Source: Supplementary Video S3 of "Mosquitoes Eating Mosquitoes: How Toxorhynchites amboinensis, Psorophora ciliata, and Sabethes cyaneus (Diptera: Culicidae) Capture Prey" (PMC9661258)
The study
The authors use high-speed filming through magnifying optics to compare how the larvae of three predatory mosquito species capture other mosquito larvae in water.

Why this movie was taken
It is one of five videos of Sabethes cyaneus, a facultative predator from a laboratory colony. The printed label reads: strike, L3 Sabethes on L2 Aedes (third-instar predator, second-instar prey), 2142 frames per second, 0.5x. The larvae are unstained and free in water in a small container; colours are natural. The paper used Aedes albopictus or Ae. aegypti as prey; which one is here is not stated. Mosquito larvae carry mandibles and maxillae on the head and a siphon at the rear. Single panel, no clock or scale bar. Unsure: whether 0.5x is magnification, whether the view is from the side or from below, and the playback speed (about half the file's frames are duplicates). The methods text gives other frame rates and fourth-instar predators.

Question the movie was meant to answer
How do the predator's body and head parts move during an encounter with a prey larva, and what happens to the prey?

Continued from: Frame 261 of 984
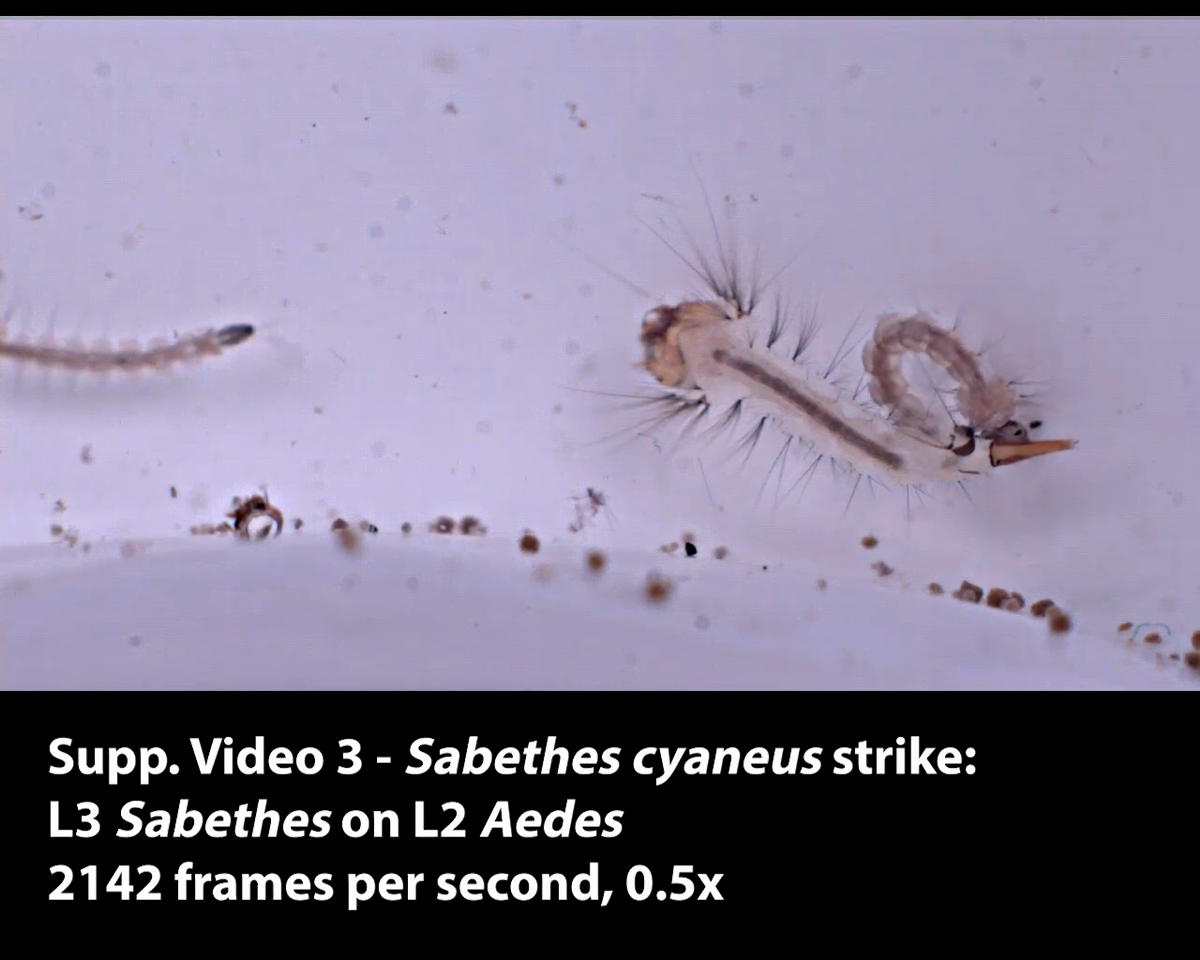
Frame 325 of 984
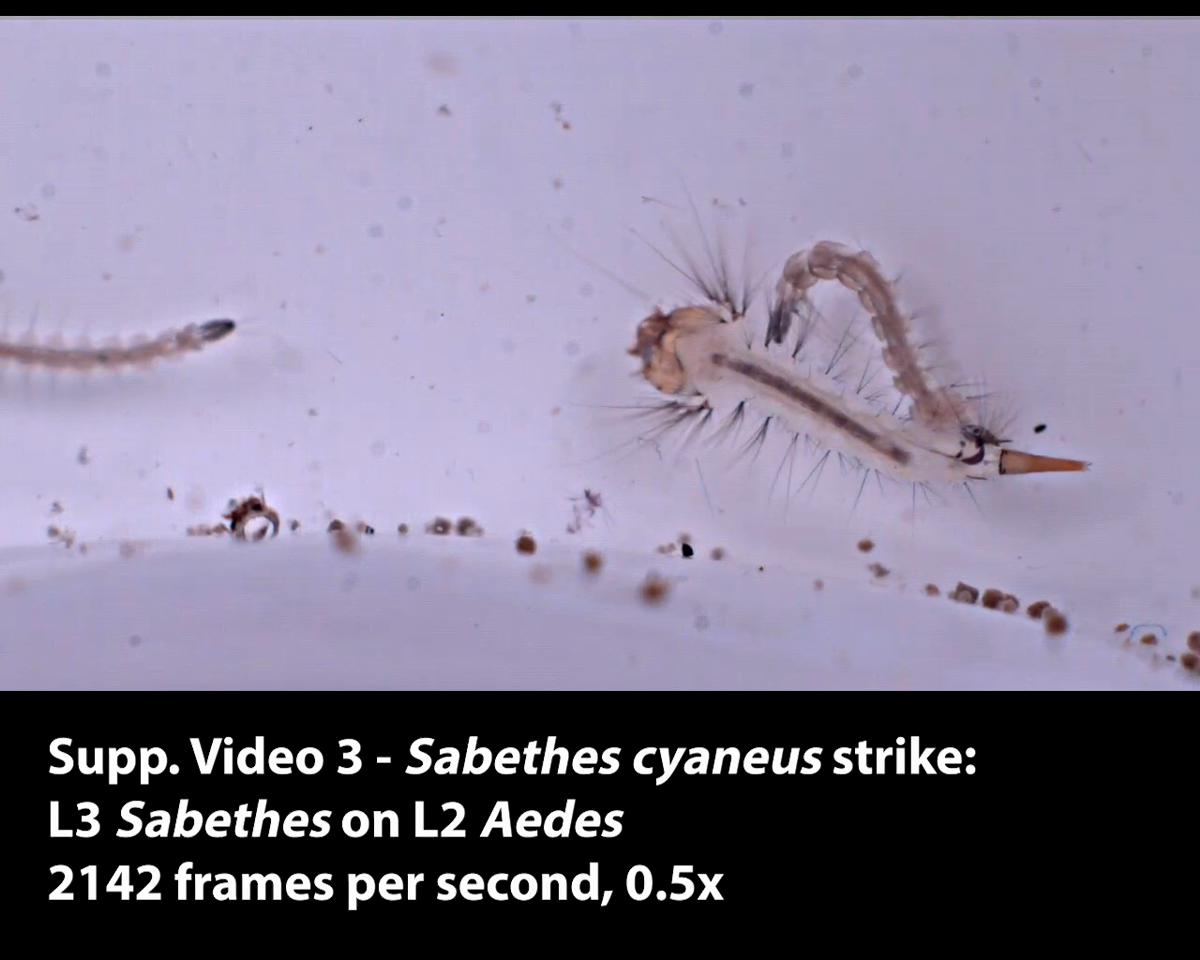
The Aedes unrolls its second bend from the front, and its own stroke now brings its tail toward the predator's jaws. Its siphon emerges from behind the predator's rear abdomen and travels along the flank toward the thoracic setae. The prey's thorax and front abdomen straighten while its head stays near the predator's anal segment, leaving the bend in the rear abdomen. This repeats the tailward wave of the first stroke, on the opposite side. The free tail movement confirms that it was not gripped, although it may now brush the predator's flank setae.

The predator's head keeps turning gradually with the front trunk and now edges forward, with the mouthpart region more exposed. This could be preparation for a strike, perhaps triggered by touch or water flow, or simply the last of the slow straightening; individual mandibles cannot be resolved. The midgut line now curves about ten degrees the other way, bowing toward the prey's side. The siphon, almost in line with the trunk, has swung outward rather than sweeping prey forward, so that swing was opening, not capture. No bite is visible.

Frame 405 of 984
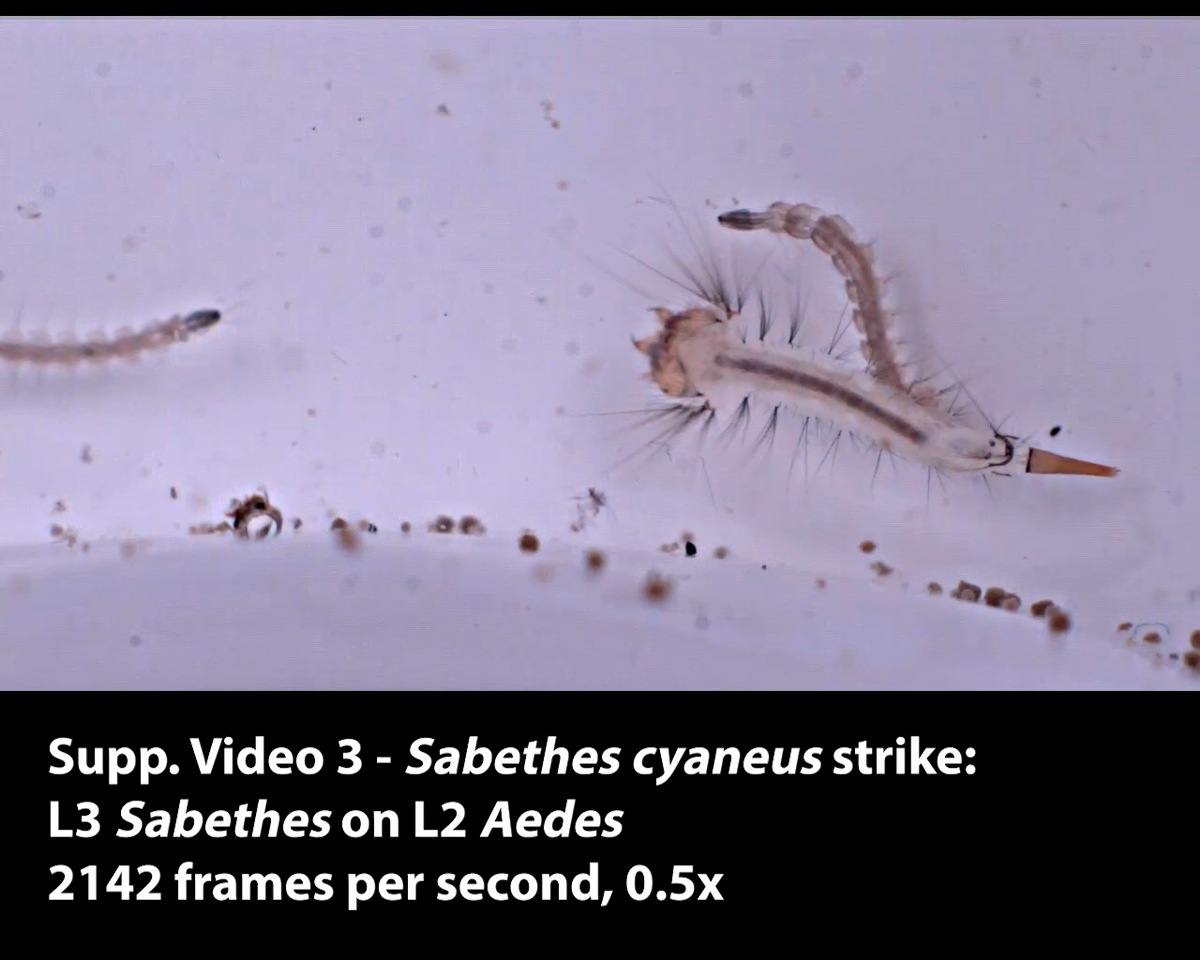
The predator is now readying its head and trunk while its target swings out of reach. Two hooked structures at the front of its head, most likely maxillae or mandibles, first curve toward each other around a pale gap; late in the interval their tips part. A tilt of the head may help expose them, but separating tips make real opening likely. The head stays almost in place as the tail slides backward, and the midgut's reverse curve deepens to nearly 30 degrees, now mainly because the front trunk keeps turning. This extends the slow unbending past straight. Trunk muscles could be loading the body for a strike, although continued extension with some body roll would look similar.

The Aedes finishes its second stroke as the bend runs into its last segments. Its siphon sweeps close past the predator's thoracic setae and away, and no bite follows. Its head stays beside the predator's rear abdomen, as the predator's tail slides past it. The jaws therefore face away from the prey's head, and a strike would need a strong body bend.

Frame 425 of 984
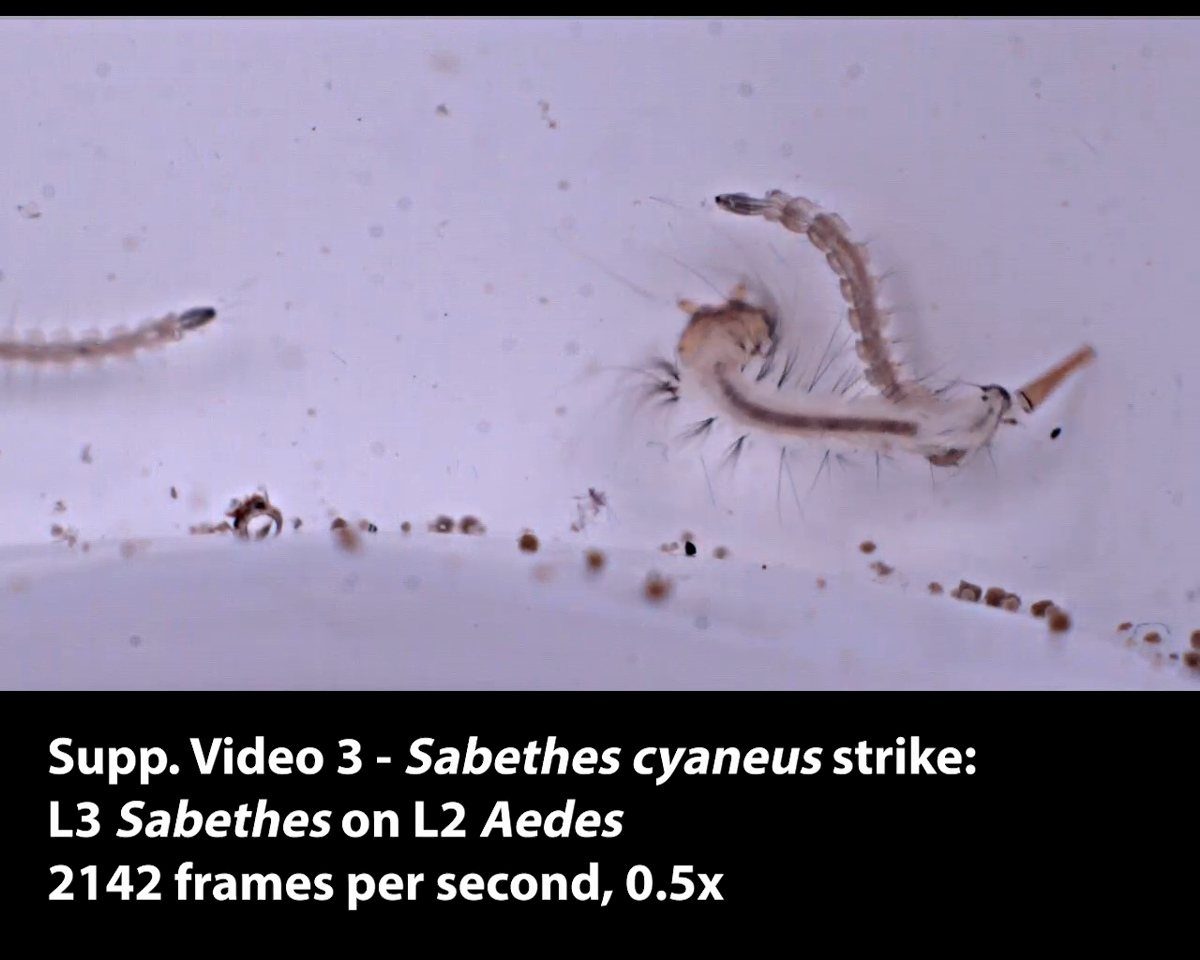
The predator launches its strike by folding its whole body toward the Aedes. After a near-still start, siphon and trunk begin to swing within about a millisecond of each other, so neither end clearly leads; head and thorax then whip round while the mid-trunk recoils the other way. The midgut line reverses its curve, from almost 30 degrees one way to more than 50 the other in roughly three milliseconds, so longitudinal muscles along the prey-facing flank are probably shortening hard against internal fluid. The preceding opposite arch may have been a wind-up. Bending both ends together probably helps the head turn with less recoil of the whole animal.

The jaws open as the fold begins: the gap between the two hooked mouthpart tips roughly doubles, though head rotation may exaggerate this. They aim toward the prey's rear end, with no bite visible. The Aedes barely changes posture, so it shows no escape response yet. A brown body emerges beyond the opposite edge of the predator's rear abdomen, most likely the prey's head, uncovered as the predator's trunk shifts across it.

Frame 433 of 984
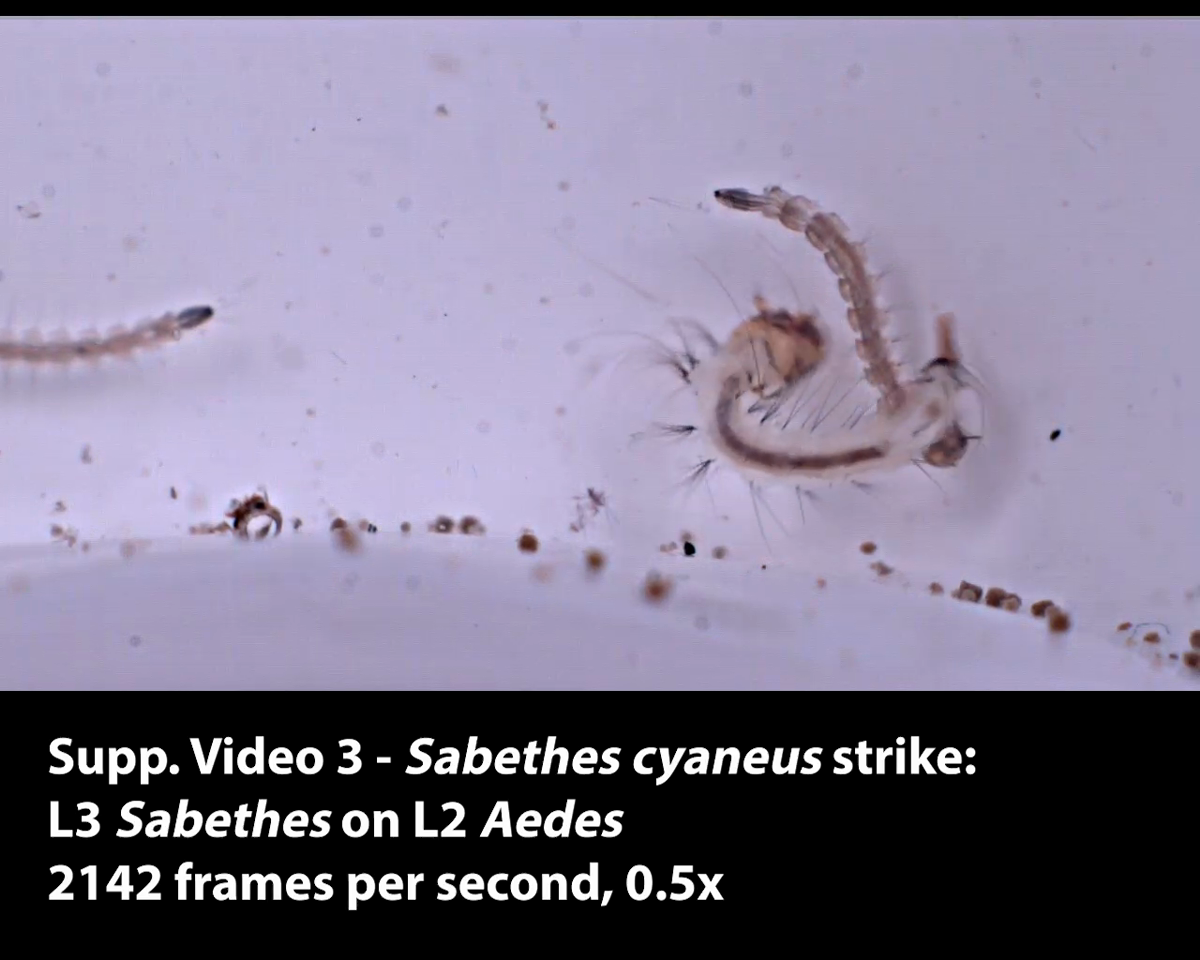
The predator is closing its body into a U around the Aedes, so head and tail converge on the prey's trunk from opposite sides. The head turns until its dark front edge faces the front half of the prey's abdomen, while the siphon swings from pointing outward to standing beside the prey's other flank. The siphon also looks shorter, so the tail is probably tilting in depth. The midgut curves most sharply near the thorax, and the mid-trunk bows away from the prey, as expected if muscles of the inner flank keep shortening and the two ends balance each other's turning.

One mouthpart point remains visibly spread, but the head has not reached the prey. The Aedes holds its posture, even as the predator's tail slides off its head and fully exposes it. If about half the frames are duplicates, this took only about two milliseconds, probably too brief for a reflex escape.

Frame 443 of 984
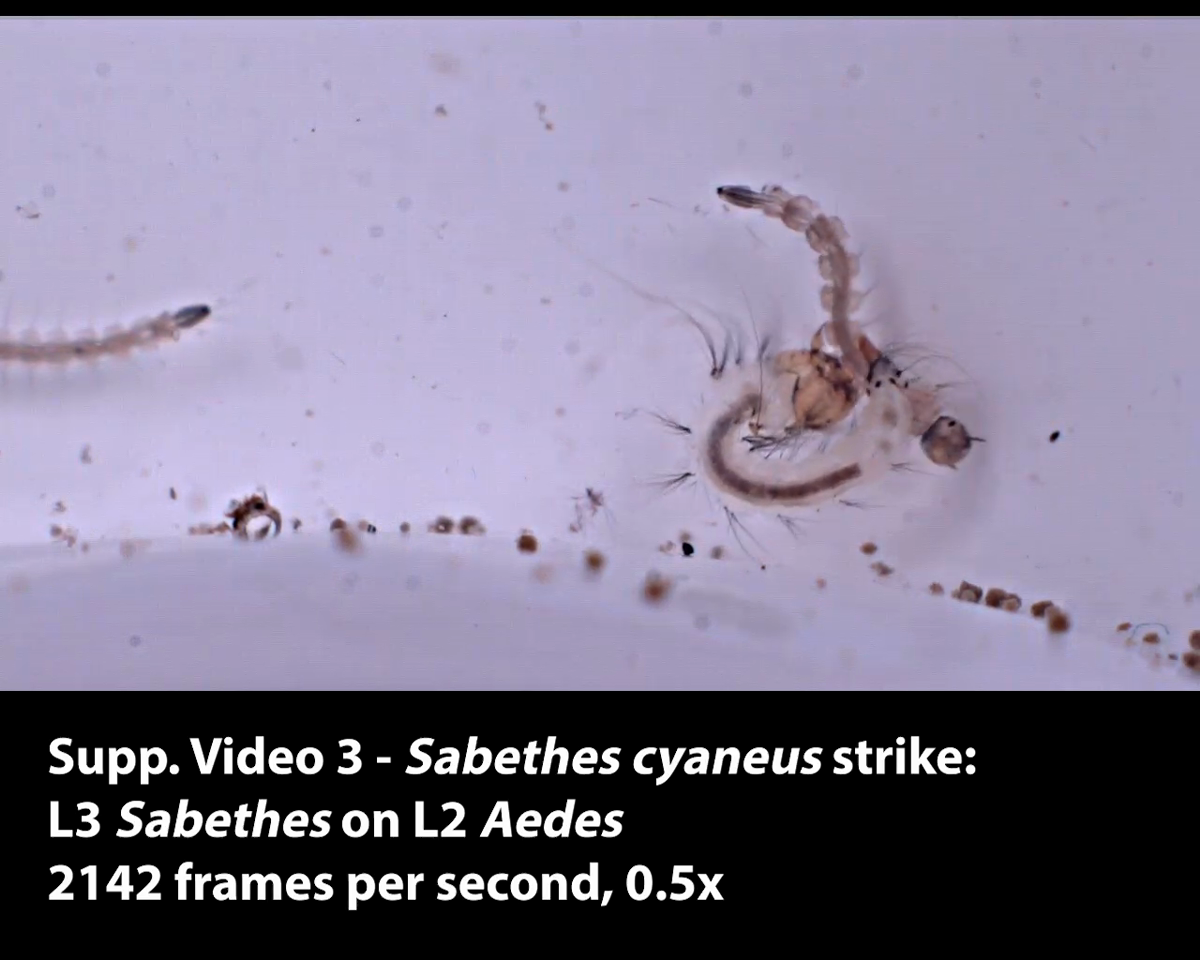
The predator completes the fold and traps the front of the Aedes's abdomen, close behind the thorax, between its head and tail. The siphon swings in first, lying against the prey's outer flank, and the head then lunges across the remaining gap. The prey's trunk shifts toward the jaws and its smooth arc becomes kinked, with a straighter stretch beside the siphon. This displacement suggests that the tail is pressing the prey into the mouthparts, though the jaws may also be pulling. It makes mere overlap in depth unlikely.

One hooked mouthpart, probably a maxilla or mandible, stands clear as the head arrives, then begins to lean over the prey on the side opposite the siphon, so the prey lies within the gape. Piercing cannot be seen. The predator's inner-flank muscles are probably still shortening, as its bend tightens.

The Aedes's rear siphon end barely moves, but its head rolls slightly and exposes an eyespot. That is more likely passive twisting than an escape stroke.

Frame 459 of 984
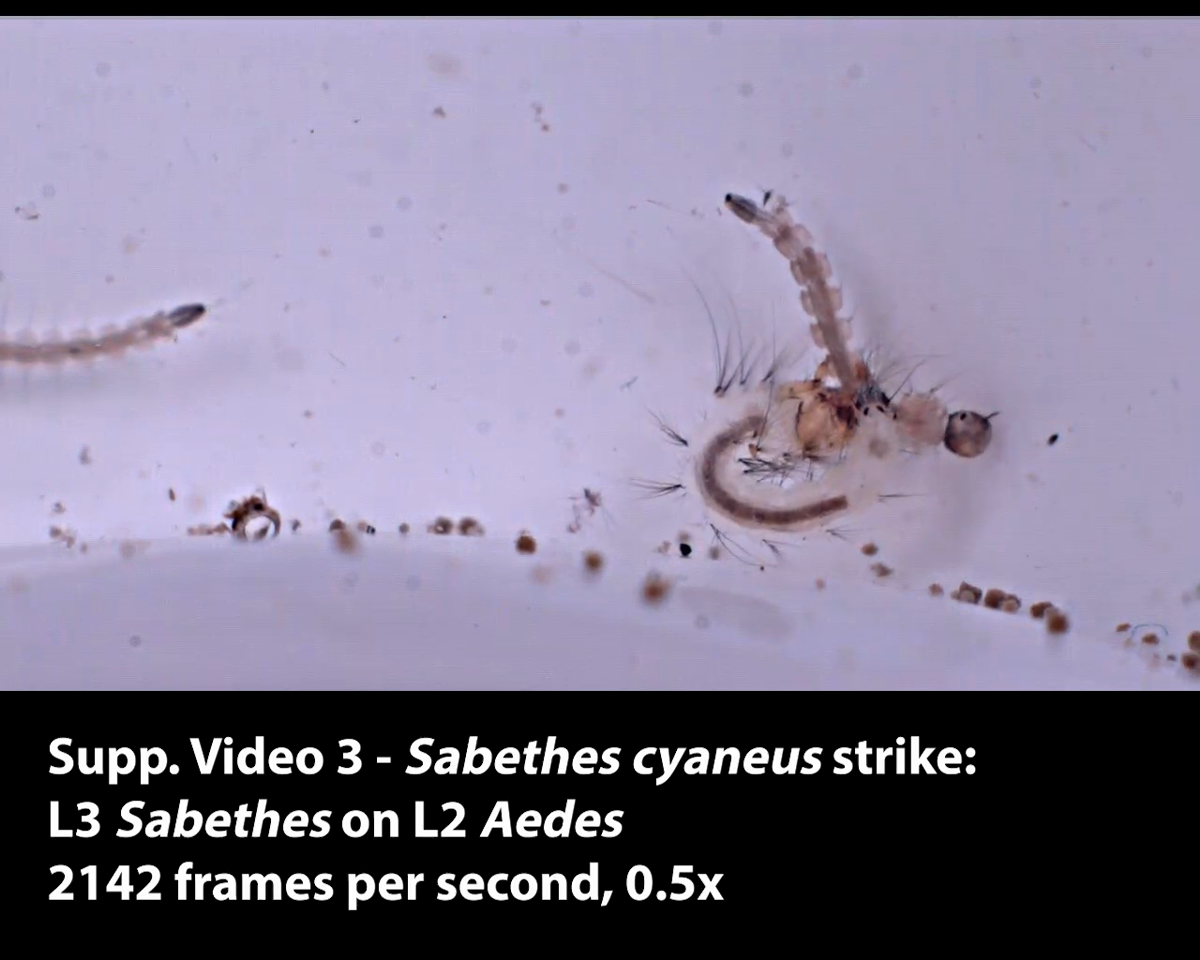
The predator now holds its fold and draws the captured Aedes inward, shifting from the fast strike to securing its catch. Its U stays tight as the whole body shifts away from the prey's tail, and the flank setae stream behind, as expected from drag. The head moves with the body, so trunk motion, more than neck motion, is probably pulling the prey.

The front of the prey's abdomen follows while its siphon end lags, and the rear abdomen straightens from an arc into a taut line leading to the jaws. The bend concentrates at the mouthparts, with the thorax and head pushed out beyond the predator's tail. This makes a real grip between jaws and siphon more convincing. The hooked mouthpart, erect just before contact, now curves round behind the prey's trunk with a shrinking gap beneath it, so the jaws are most likely closing, though piercing cannot be seen.

The prey's last segments also roll, exposing a dark part of the anal segment beside the siphon. With probably only about four milliseconds elapsed, passive pulling and twisting explain this better than escape. No wound is visible.

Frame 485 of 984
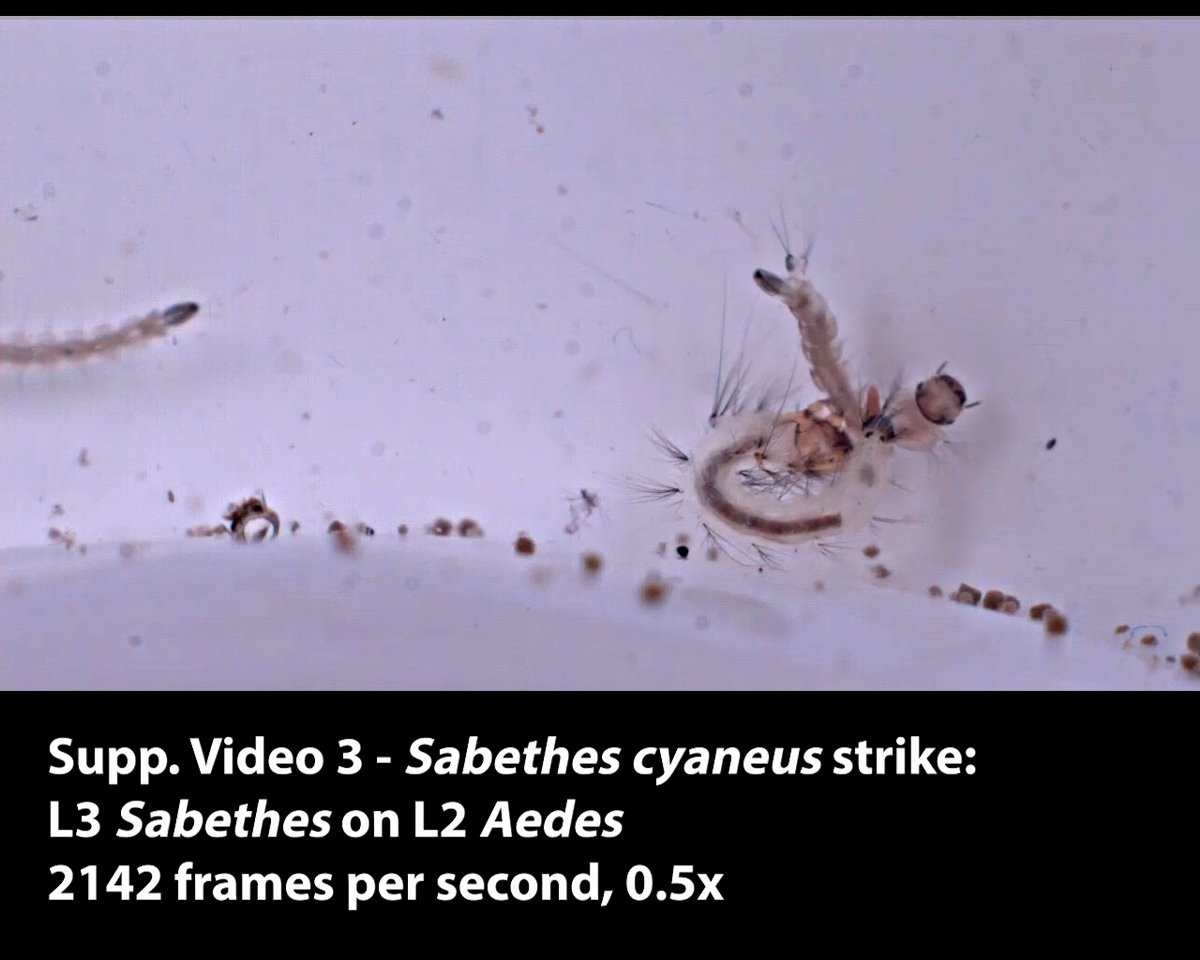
The predator now holds the captured Aedes almost still in a tight, nearly closed ring, while the prey's two free ends fold around the grip. The predator's midgut arc barely changes and its head shifts only slightly, so the fast shortening of its inner-flank muscles has probably given way to sustained tension. The tapered siphon stands out more clearly beside the jaws, still bracing the prey from the opposite side. The hooked mouthpart lowers from a tall arch to lie flatter toward the prey, probably continuing to close, though a roll of the head could contribute. Repeated jaw strokes cannot be seen.

The prey's rear abdomen draws steadily toward the jaws and looks markedly shorter, its anal setae streaming behind. Muscle contraction, tilting in depth or being pulled through the grip could each explain that. Its head and thorax swing up toward its own tail, sharpening the trunk into a V. This runs opposite to the predator's slight shift, so simple lag does not explain it: the prey may be starting an active bend, or the siphon may be levering it round. It does not get free, and no wound is visible.

